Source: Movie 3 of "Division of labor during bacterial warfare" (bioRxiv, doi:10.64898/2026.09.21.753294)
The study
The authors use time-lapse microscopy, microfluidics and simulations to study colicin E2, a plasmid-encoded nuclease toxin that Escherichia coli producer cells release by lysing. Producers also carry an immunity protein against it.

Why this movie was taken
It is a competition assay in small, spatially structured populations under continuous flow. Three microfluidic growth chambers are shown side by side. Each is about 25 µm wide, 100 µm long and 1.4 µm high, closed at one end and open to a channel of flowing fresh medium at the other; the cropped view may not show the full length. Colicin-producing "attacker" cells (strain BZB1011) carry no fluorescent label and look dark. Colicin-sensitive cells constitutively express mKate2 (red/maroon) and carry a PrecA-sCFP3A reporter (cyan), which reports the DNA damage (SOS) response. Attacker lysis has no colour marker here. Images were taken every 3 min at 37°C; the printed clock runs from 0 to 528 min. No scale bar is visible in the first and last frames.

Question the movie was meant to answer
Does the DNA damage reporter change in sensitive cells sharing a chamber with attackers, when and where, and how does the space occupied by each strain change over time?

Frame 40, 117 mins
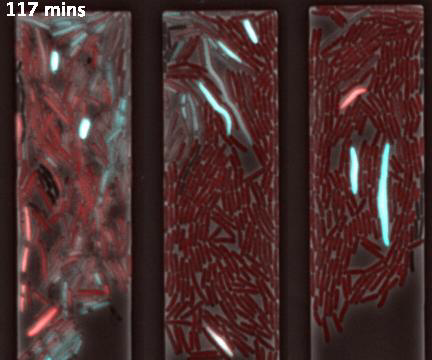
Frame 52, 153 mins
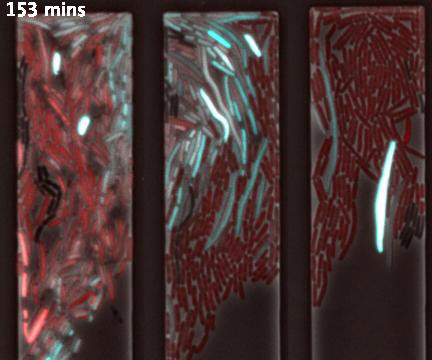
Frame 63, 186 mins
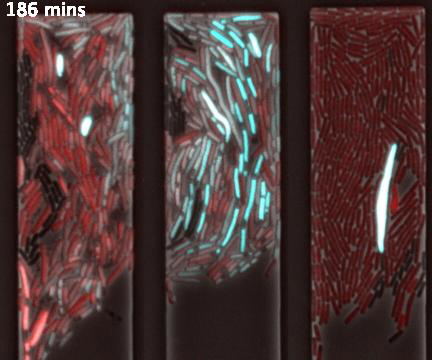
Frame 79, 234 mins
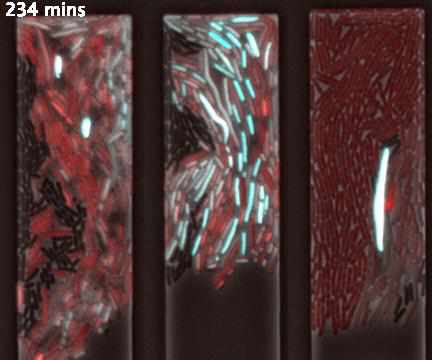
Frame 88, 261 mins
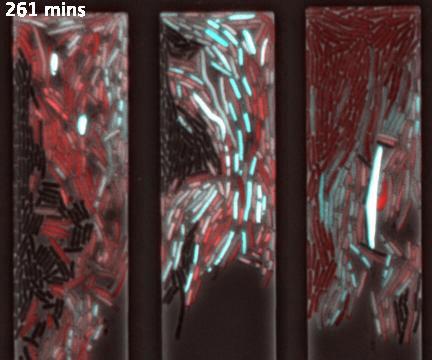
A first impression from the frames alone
SOS filaments abruptly become chains of short bright segments separated by dark gaps. Seen: at 153 min the filaments are long, smooth and moderately bright. At 165-186 min the same region holds aligned shorter, brighter segments with dark gaps, just as the surrounding cells stop growing, and the pattern then stays nearly fixed for hours. Known: SOS normally blocks division through SulA, so coordinated septation at the moment of collapse would be surprising. Inference: cytoplasm may condense and retract inside the filament (plasmolysis-like), some compartments may empty, or pre-existing constrictions may close. The simultaneous brightening fits condensation, though continued synthesis could also contribute.

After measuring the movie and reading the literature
Poisoned filaments' contents split into brighter blocks
In a few filaments of toxin-damaged E. coli that could be followed, the glowing contents split within about three to six minutes into a row of brighter blocks separated by dark gaps, most likely because the cell's interior shrinks inside its shell, although no shell or membrane marker was available to prove that.

What could not be tested comes first. No membrane, wall, periplasm or division marker exists in these movies, so shrinkage of the cytoplasm inside the wall is inferred. How common the change is could not be counted: the automatic gap counter failed where gaps are obvious.

Sensitive E. coli hit by colicin E2 switch on a DNA damage reporter, and some grow into filaments. The first reader saw filaments turn into chains of bright segments with dark gaps. That is real. Four filaments were traced in chamber 2, and all four end with a gap. They remain in view throughout and switch at different frames, so this is not one simultaneous collapse. Only one of the four is a clean one-frame case.

In that filament the end-to-end length holds (100 to 98 px) while lit length falls from 100 to 84 px, and red protein leaves the gaps too. In two others brightness jumps 33% and 38% in one frame. In all three usable traces the integrated signal does not fall, which argues against emptied compartments. Gaps of 1.2-2.5 um in three of four argue against septa.

Several measurements cut the other way. The clean filament brightens by 19%, little above its earlier 12-13% per frame. The fourth filament brightens gradually. Two lose 11-13% of total length. One gap is only 0.6 um and fades below threshold. Another filament dips a frame early. Width does not shrink, and the integral is only approximate. Condensation remains the best account, at about 75%.

Chains appear by eye in chamber 3, and not clearly in chamber 1 in the frames viewed. One isolated filament in Movie 4 breaks into bright lengths between frames 36 and 38 and keeps its place in frame 39, then leaves view; its gap matches the medium, which a physical break would also give. Long reporter-positive filaments before killing are smooth by eye, as are two in sensitive-only chambers of Fig. 5E.

Fig. 5C shows the change without comment. The text passages searched do not mention it; Figs 1-4, S1-S6, S8 and S9 were not opened. The phenotype is known from ciprofloxacin, with membrane markers (PMC8055701). What is left as new is the trigger. One puzzle deserves a test: cells killed by a DNase colicin reportedly exclude propidium iodide (PMC7372221), whereas the antibiotic work blames membrane damage. Filming a periplasmic and a membrane marker with that dye through the switch would settle both points.

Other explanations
1) Septation (about 12%). For: C's narrow gap, D's earlier shallow dips, quarter positions in A. Against: wide gaps in A, D and E, no growth or separation of segments seen (A measured only to frame 61, 15 min). Constrictions could set where the cytoplasm parts, which would combine both.
2) One compartment of an already septated filament lyses and empties (about 8%). Should lower the integral; it did not in 3 of 3 usable traces, but synthesis and neighbour light could hide a small loss. The gap at medium brightness in Movie 4 fits this, or a physical break, as well as condensation.
3) Other cells moving in, focus or display scaling (about 3%). Against: same filaments in consecutive frames, neighbours unchanged in the same frames.
4) Continued reporter synthesis alone (about 2%). It clearly contributes (integral rises throughout, and could explain most of the brightening in A and E), but does not make gaps.

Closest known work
Nearest: PMC8055701 (opened, passages read): in ciprofloxacin the E. coli cytoplasm fragments and grows denser in about 1 min, the inner membrane retracts, cytoplasmic fluorescence rises and filamentation ends at that step. Same: filaments, DNA-damaging cause, bright compartments with gaps. Differs: drug not colicin; membrane markers; phase-light gaps; about 90% of condensed cells later lyse. Left as new: only the trigger, a nuclease colicin from a neighbour, and that only by inference.
PMC7372221 (opened, passages): cells killed by a DNase colicin do not take up propidium iodide; condensation not described in the passages read.
PMC5509375 (opened, passages): LL-37 causes shrinkage with permeabilisation; no segments in the passages read.
PMC5061873 (opened, passages): latent septation sites persist in FtsZ-deprived filaments.
PMC12462666 (abstract only): nucleoid compaction in ciprofloxacin.

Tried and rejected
An automatic end-to-end gap counter did not rise at the transition in chamber 2 (0-4 gaps per frame both before and after) although gaps are plain by eye; touching cells merge. It failed its positive case, so there is no count of how many filaments segment. The blue channel as phase-only in Movie 4 was too compressed. Fixed boxes on gaps missed them as they moved (58-61 values up to 151). Dip test on an always-bright filament: 0.27 at frame 48 (mis-traced) and 0.50-0.61 at frames 53-63, saturated, so a weak control. A's own dip before the switch was 0.65 and 0.86, after it 0.34 and 0.30.

